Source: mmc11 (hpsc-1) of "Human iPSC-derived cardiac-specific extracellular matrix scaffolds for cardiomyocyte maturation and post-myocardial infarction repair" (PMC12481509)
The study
The authors grow sheets of human fibroblasts on finely grooved PDMS, remove the cells, and use the remaining extracellular matrix (ECM) as a scaffold for cardiomyocytes made from human induced pluripotent stem cells (hiPSC-CMs). The ECM comes from hiPSC-derived cardiac fibroblasts, primary adult cardiac fibroblasts or dermal fibroblasts; collagen-I-coated cover glass is the comparison.

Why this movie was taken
It is one of several videos of hiPSC-CMs after 7 days of culture, used to measure contraction by tracking image deformation (digital image correlation). From its label, this is most likely replicate 1 on hiPSC-cardiac-fibroblast ECM; the label is not explained further. Single panel, grey image that looks like transmitted light, although the methods speak of confocal videos; no fluorescent marker is mentioned for these videos. Analysed videos had about 400 images of 704 × 532 µm; whether this file shows that full field is unsure. No clock or scale bar; frame interval not stated. The round outlines are not identified.

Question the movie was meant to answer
What movement, if any, does the cell layer show, how often, how large, and in what direction?

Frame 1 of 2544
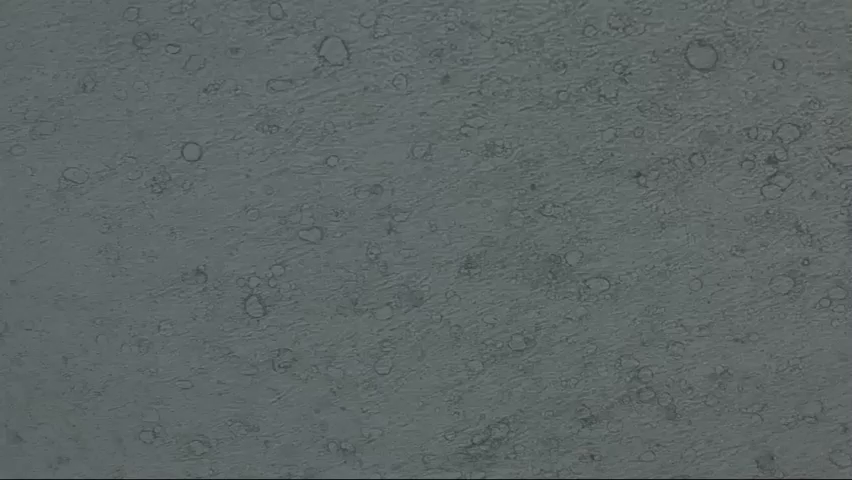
The hiPSC-derived cardiomyocytes have probably spread into a sheet over matrix laid down by fibroblasts on a grooved surface, and the layer's fine grain runs mostly one way, slightly oblique to the field's long axis. That fits cells, matrix or both following the grooves; without a label, unstained contrast cannot separate them, nor show sarcomeres.

In cardiomyocytes generally, an action potential opens L-type calcium channels, the entering calcium releases more from the sarcoplasmic reticulum, and troponin lets myosin pull on actin until calcium is pumped away. hiPSC-derived cells are immature and usually fire spontaneously, and gap junctions can spread each beat through a connected layer. Aligned matrix would be expected to orient myofibrils through integrin adhesions, so that shortening favours one axis. The movie tests this mechanically: displacement of the sheet's texture gives beat rate, size, direction and synchrony.

At this moment the layer looks continuous, with no obvious bare gap. Many round to oval outlines are scattered through it, some clustered; they could be vacuoles, rounded or dying cells, or blisters between cells and matrix, and they may serve as natural position markers. A single frame cannot say whether the cells are contracted, relaxed or quiescent, so this is only a provisional reference position.

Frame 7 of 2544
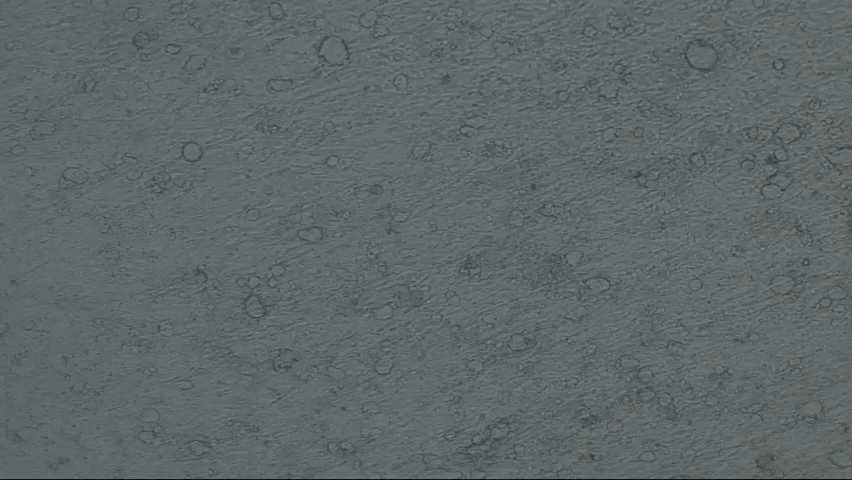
The cardiomyocyte layer begins no new contraction over these few frames, but it is probably finishing one. Between the first frame and the next few, the round outlines and the oblique grain make a very small shift in mixed local directions and then settle, as a sheet would when its last cross-bridges let go. The fine texture also settles after the first frame as the video encoding catches up, so part of this recoil could be an imaging effect.

The simplest reading is that the cells are relaxing: calcium is being pumped back into the sarcoplasmic reticulum and out of the cell, and the elastic matrix and neighbouring cells return the sheet to its resting length. Because the frame interval is unknown, six frames may cover only a small part of one cycle, so this says nothing yet about beat rate. The first frame is therefore a slightly disturbed reference; the positions a few frames later are the better resting ones.

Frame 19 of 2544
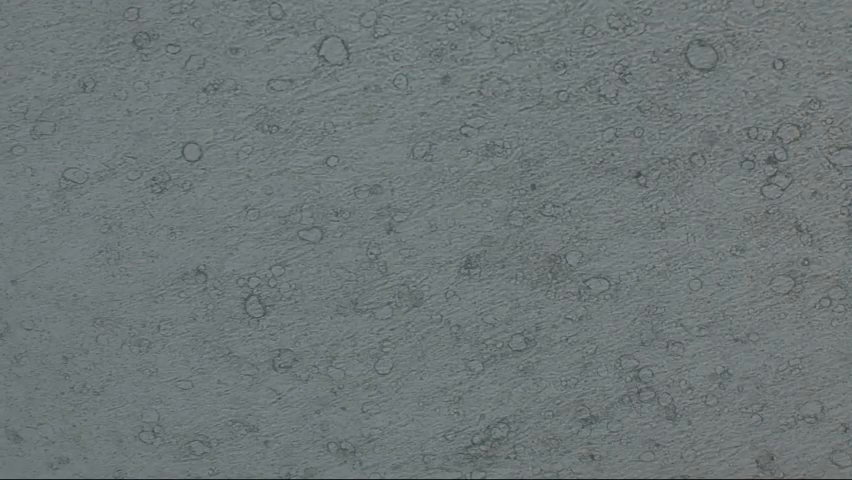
The cardiomyocyte layer makes no new contraction here; the faint recoil of the first frames fades out and the sheet comes to rest. Isolated round outlines, the clustered ones and the oblique grain between them then keep the same spacing, with no excursion and return. The whole field brightens together while nothing moves, so this is most likely a change in lamp or exposure rather than cells thinning or changing shape.

A beat would be expected to pull neighbouring markers together, probably along the grain, then let them relax back as calcium is pumped away. Nothing of that kind starts here, so the cells are most simply in diastole, with calcium low and few cross-bridges pulling, although a longer silence cannot yet be excluded. The round outlines also hold their size and shape, so they are not visibly swelling, collapsing or drifting free on this timescale, which supports using them as position markers.

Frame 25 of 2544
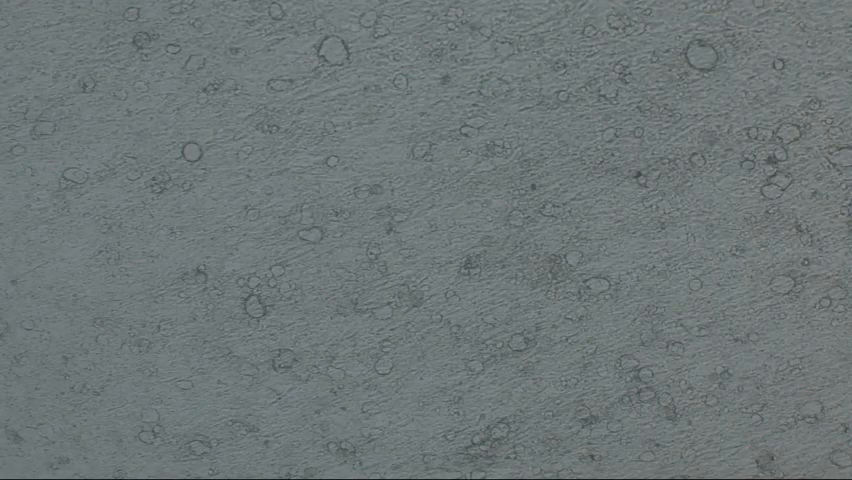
The cardiomyocyte layer remains mechanically quiet: in the part of the sheet where the image changed most, isolated round outlines, the small vesicle-like clusters and the grain between them keep the same spacing and shape, with no pull along the grain and no recoil. The slight differences in fine texture have no shared direction, so they do not indicate shortening.

The rest has now lasted roughly 15 frames since the faint early recoil died away. Cells between spontaneous beats, with calcium low and few cross-bridges pulling, would look like this. Stillness of both single outlines and clusters gives no sign of even a local beat in this region. Without a frame interval, the pause cannot be turned into a beat rate.

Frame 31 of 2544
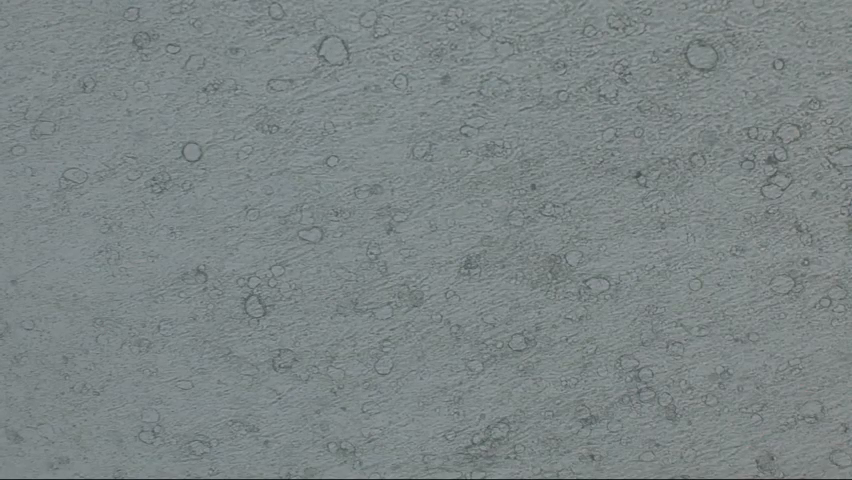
The cardiomyocyte layer still rests. In a sparser part of the sheet, single outlines, a budded cluster and the fine streaks between them all keep their spacing, with no shift along the grain and no return. The only change is a field-wide brightening. Because it comes without displacement, it is most likely illumination or exposure again, and it should not be counted as a beat.

The rest has lasted roughly 20 frames since the early recoil faded, and this second closely followed region is as still as the first. A connected sheet between beats, with calcium low, would look like this. There is also no slow creep, so the cells keep a stable grip on the matrix over this short stretch.

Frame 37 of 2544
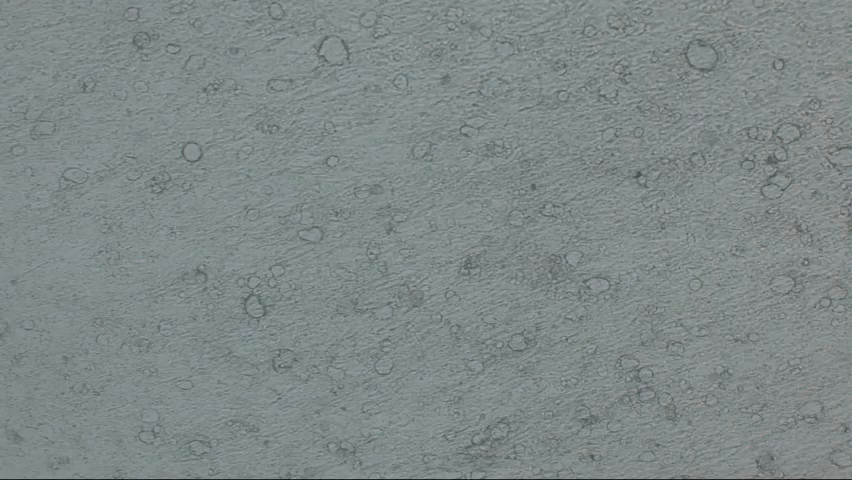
The cardiomyocyte layer stays mechanically quiet almost to the end of this interval, roughly 25 frames after the early recoil faded. The single round outlines, the budded cluster and the fine streaks between them keep their spacing, with no pull along the grain and no recoil. The slight tonal differences in the layer come without displacement, so they do not indicate shortening.

Outlines far apart hold their places equally well, so there is also no sign of passive stretch, which a contracting neighbouring region would be expected to impose on resting cells joined to it. That argues against a beat nearby at these moments and fits cells in diastole, with membrane potential and calcium low until the next action potential arrives.

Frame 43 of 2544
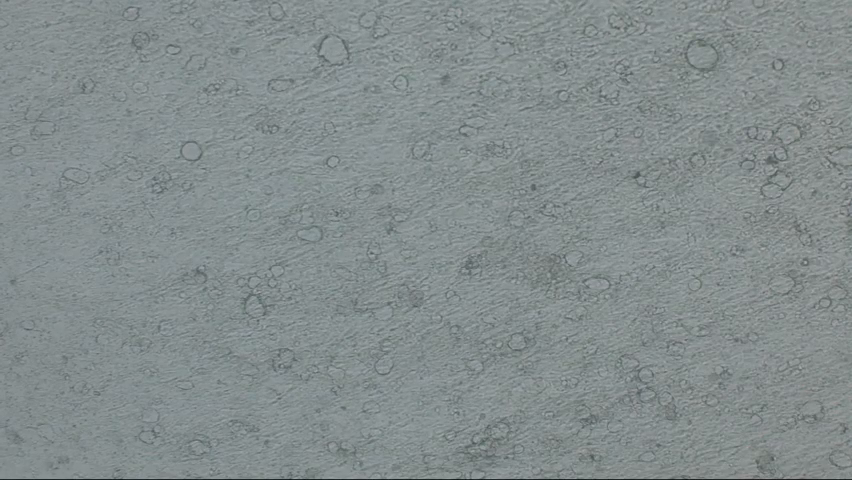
The cardiomyocyte layer contracts: within a few frames, around frame 39, the sheet goes from rest to most of a full beat. The movement is small, about 0.05% of the field's width in a typical place and up to about 0.2% in the most mobile patches, and it differs in direction from patch to patch. That is why the large isolated outline can shift while its neighbours show no matching move. The grain shifts with the outlines, which separates this from jitter of single markers.

Mixed directions with almost no net shift of the whole field rule out a bumped stage. They are what a sheet held to its matrix should do when many cells shorten together: stronger patches draw inward and the material between them is dragged or stretched. By inference an action potential has spread through the layer, calcium has risen, and myosin is pulling. The slightly softer rims may come from that motion or slight thickening, though encoding could add to it.

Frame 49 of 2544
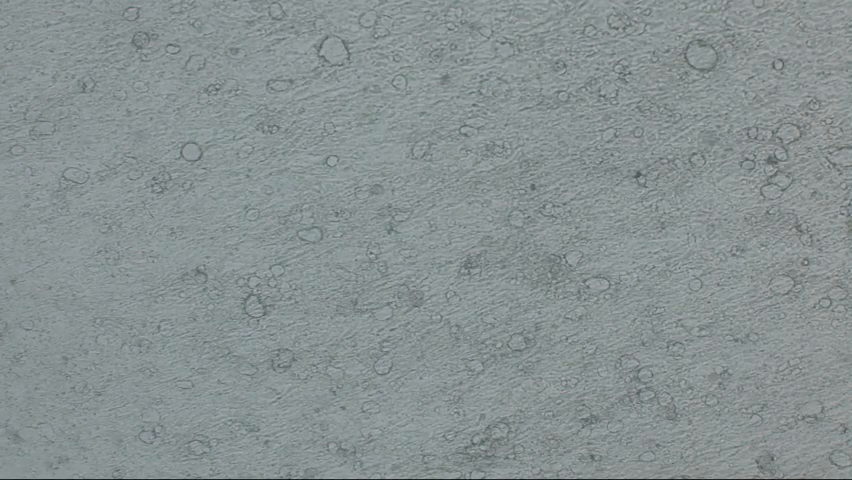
The cardiomyocyte layer holds its contraction, reaching the peak of the beat near frame 46 and staying close to it. This interval shows a crowded part of the sheet, where touching ovals surround a dark body; the group keeps its arrangement because neighbouring outlines ride together on the same patch, while the patches themselves are displaced from rest. Local shortening averages only about 1% and exceeds 2% in the strongest spots, with matching stretch beside them.

A plateau of this kind fits calcium staying high enough for cross-bridges to keep cycling after the rapid onset, though calcium is not reported here. The balance of shortening and stretching means that the sheet as a whole does not become shorter: cells gripping the matrix work against one another and against that matrix. This explains why markers far apart hardly change their separation even at the height of the beat.

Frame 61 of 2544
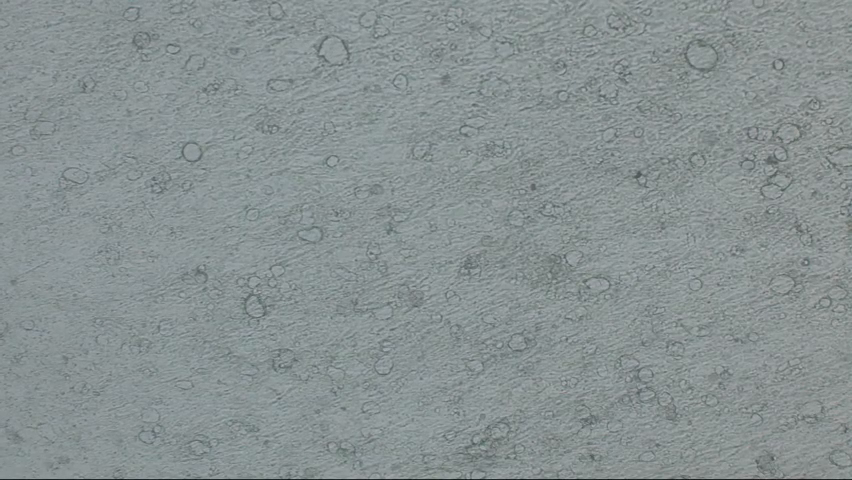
The cardiomyocyte layer relaxes. From the plateau of the first full beat it lets go over about ten frames, and by frame 61 the outlines and the grain are most of the way back to where they lay before the beat. In the sparser part of the sheet, the large oval, the small rounded structures packed against it and the single rings return together with the grain, so the recoil belongs to the layer and not to loose markers.

The sheet is more than half contracted for roughly a third of a typical cycle or less, then settles with a slower tail. By inference, calcium is being pumped away, cross-bridges detach, and the elastic matrix and stretched neighbouring cells restore the resting shape. The fine texture sharpens slightly, which fits motion ending but could also be encoding. The packed structures neither merge nor swell, so one beat leaves no sign of blistering or detachment.

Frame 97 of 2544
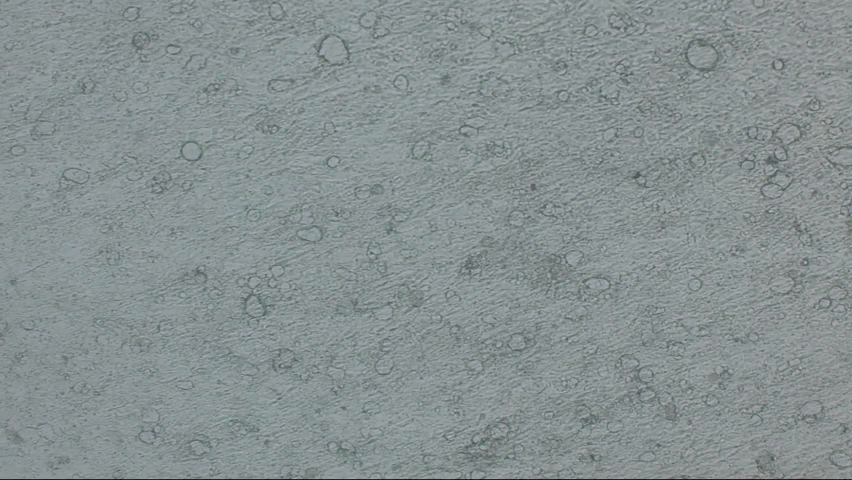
The cardiomyocyte layer finishes relaxing, rests, and then starts a second beat near frame 95, so that it is caught mid-rise at frame 97. For most of the interval the conspicuous single ring, the oval with its inner line, the granular cluster and the grain sit at their resting positions. At the end the ring and its surroundings move again, in the same local directions as before, and a smaller neighbour on another patch moves differently. That opposition is the beat's own pattern, not jitter.

The two onsets are about 56 frames apart. If the recording ran at 25 to 30 frames per second, which is a guess, this would be about two seconds, or near 30 beats per minute, a plausible spontaneous rate for hiPSC-derived cardiomyocytes. Return to rest between the beats shows complete mechanical relaxation, which fits calcium being cleared before the next action potential.

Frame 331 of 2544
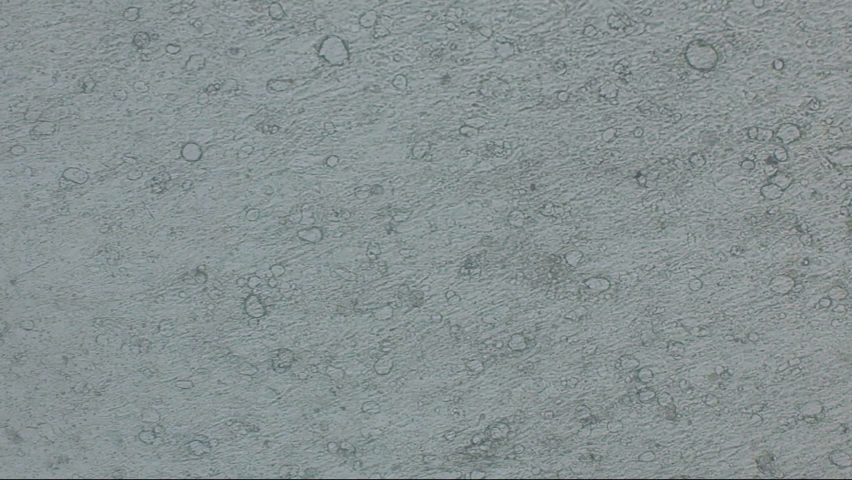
The cardiomyocyte layer is beating regularly. The second beat peaks just after frame 100 and relaxes, and four more begin near frames 152, 208, 259 and 314; at frame 331 the sheet is about halfway through relaxing. Onsets are 50 to 57 frames apart and each beat is nearly the same size, so the cells fire as one paced layer and relax fully between beats.

Each time the same patches move the same way, and the conspicuous single ring shifts by a few per cent of its own diameter and comes back. Just before the beat near frame 208, one patch beside a large round outline at the edge of the field is already contracting while most of the layer is still. This could be where excitation enters the field, or cells with a shorter delay between excitation and shortening: in other hiPSC-derived sheets, contraction begins at several sites although excitation travels one way (PMC7511828). The layer does not creep, retract or peel.

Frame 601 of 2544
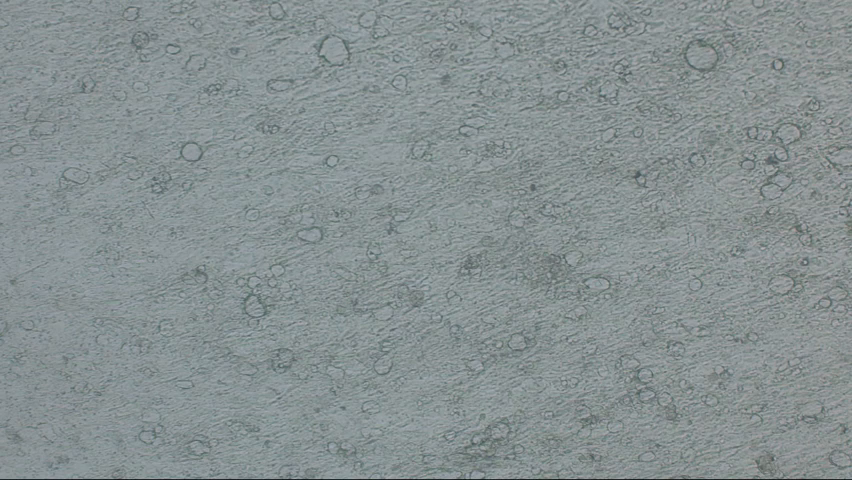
The cardiomyocyte layer keeps beating, with five beats beginning near frames 369, 426, 483, 538 and 589, and frame 601 catches the sheet contracted. The intervals stay at 50 to 57 frames and the size barely varies, so excitation is reaching the layer at a steady pace and each beat recruits the same cells.

The single ring, the oval with its inner line and the surrounding grain shift and return together with every beat, too little to alter the arrangement seen at a glance. Around frame 531 the patch beside the large round outline near the edge of the field again contracts before the far side of the layer has moved at all. Its return as the leader makes a chance twitch unlikely and favours a fixed site of early activation, or a wave that always arrives from that side. Resting positions between beats stay the same, consistent with steady attachment to the matrix.

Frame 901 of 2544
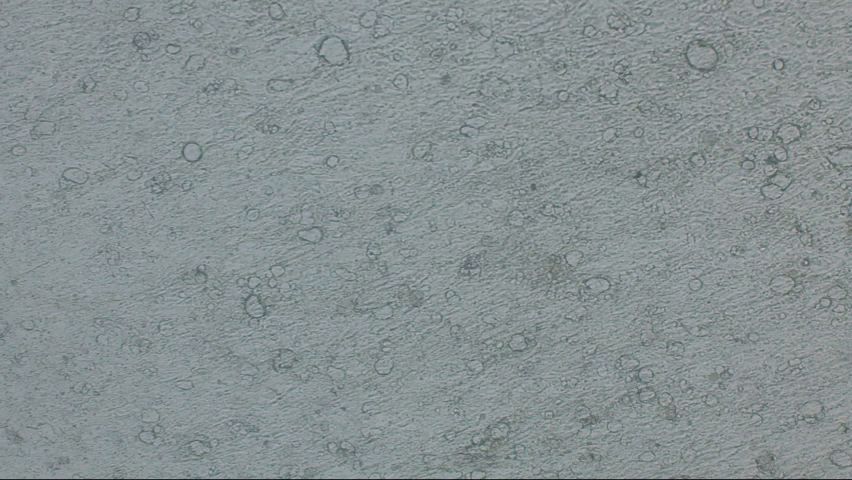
The cardiomyocyte layer makes five more beats, beginning near frames 644, 699, 754, 808 and 859, and is back at rest by frame 901. The rhythm is very even, at 51 to 55 frames, and the beat size does not fade, so there is no sign of fatigue, calcium overload or failing conduction over this stretch.

The single ring, the oval with its inner line, the granular cluster and the grain move in the same local directions each time and return. The patch beside the large round outline leads once more, just before the beat near frame 808, while the opposite side of the field is still. Gap-junction coupling would be expected to carry excitation onward from such a site, but contraction alone does not map voltage. Some successive images in the file are nearly identical, so frames may repeat, and onset times are good only to a few frames.

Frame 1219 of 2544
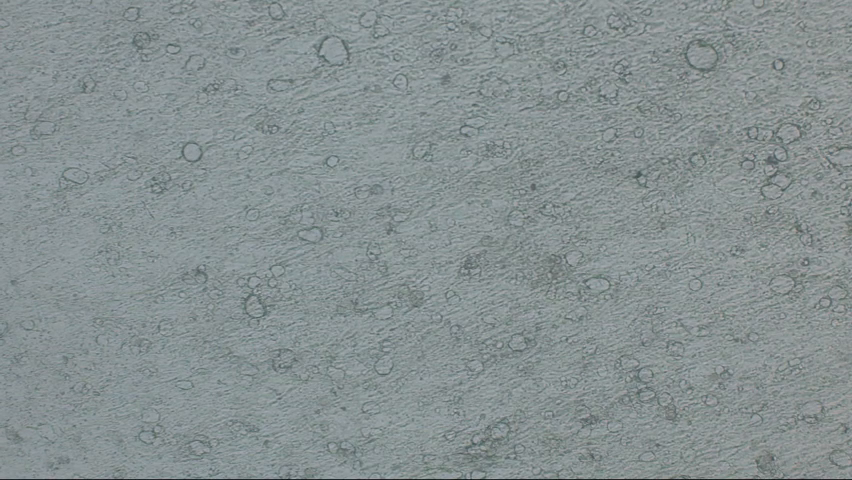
The cardiomyocyte layer makes six beats here, beginning near frames 914, 970, 1026, 1084, 1139 and 1189, and rests again at frame 1219. Intervals of 50 to 58 frames and an almost constant size point to a stable source of excitation and a layer that responds to every impulse.

In the sparser part of the sheet, the thick-rimmed oval, the small rounded structures packed beside it and the grain between them make a small joint shift and return. They move with the layer and not across it, so they are attached to it, or lie within it. Between beats the sheet returns to the same resting shape. The small rounded structures neither merge nor swell despite repeated pulling, and the sheet does not creep, so its grip on the matrix withstands the beat.

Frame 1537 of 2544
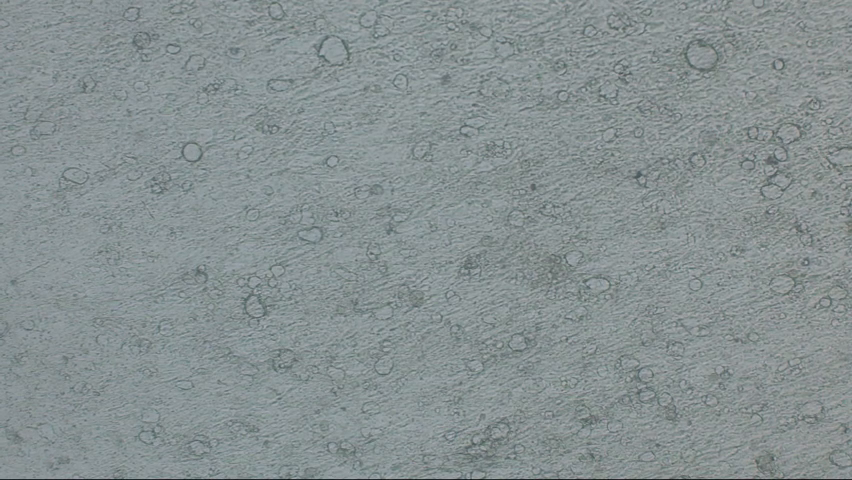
The cardiomyocyte layer makes six beats, beginning near frames 1244, 1299, 1354, 1414, 1454 and 1509, and has almost relaxed by frame 1537. Five of the six intervals are 50 to 60 frames, but the beat near 1454 follows the one before it after only about 40. It is of full size, the sheet had returned to rest first, and the next interval is normal, with no compensating pause. An early discharge that resets the pacemaker would do this, but dropped frames in the recording would look the same.

The net limit on shortening between widely spaced rings still holds, at about 1%, yet it does not mean that the cells are idle. Within the layer, patches shorten by 1 to 2% while their neighbours stretch by about as much, so the two cancel over long distances. The layer is contracting against its own attachments.

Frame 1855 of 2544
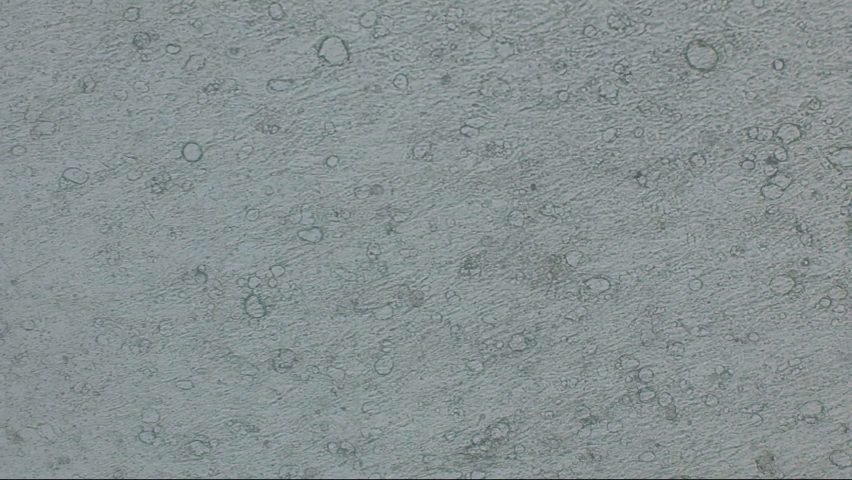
The cardiomyocyte layer makes six beats, beginning near frames 1568, 1623, 1674, 1719, 1773 and 1824, and is at rest by frame 1855. One interval, before the beat near 1719, is short at about 44 frames; the others are 51 to 59. The early beat is again of full size and is followed by a normal interval, which could be an early discharge or missing frames.

The unidentified outlines might have been lying loosely on the sheet, but the grain around them moves with them at every beat, so they report the layer's strain fairly. Before the beats near 1568, 1623 and 1773 the layer is caught part-way through onset, with one side of the field already pulling and the other still at rest. The same side has led each time this was caught, which supports a consistent direction of spread. The granular patches keep their extent, so there is no sign of cells condensing or dying.

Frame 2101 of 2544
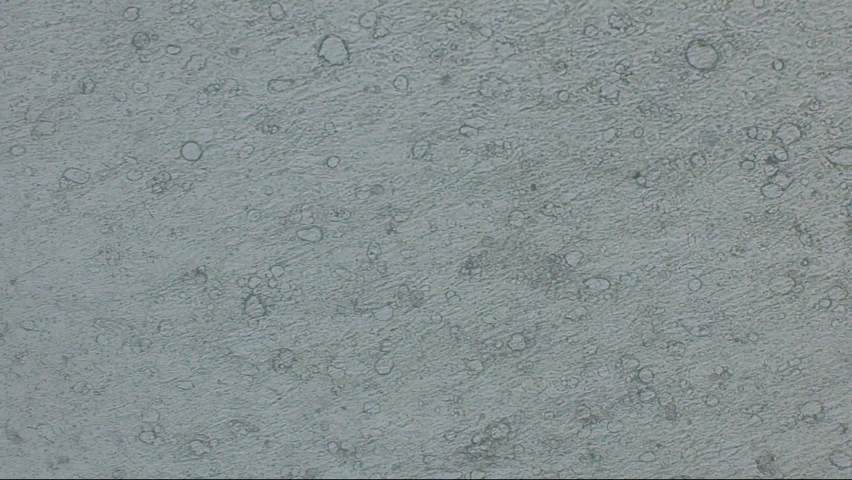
The cardiomyocyte layer makes five beats, beginning near frames 1879, 1934, 1989, 2044 and 2094, and frame 2101 catches the last one still building. The intervals are 50 to 55 frames and the beat size is unchanged, so the layer's rhythm and response are as steady late in the recording as early.

The single ring shifts by a few per cent of its diameter with each beat, and the surrounding grain does make the matching pull and release, although it is too small to see by glancing from one widely spaced image to another. At frame 2101 some regions are already fully displaced while others are about two thirds of the way, so the layer does not reach full contraction everywhere at the same instant. The packed rounded structures neither merge nor swell, and the sheet does not retract or peel.

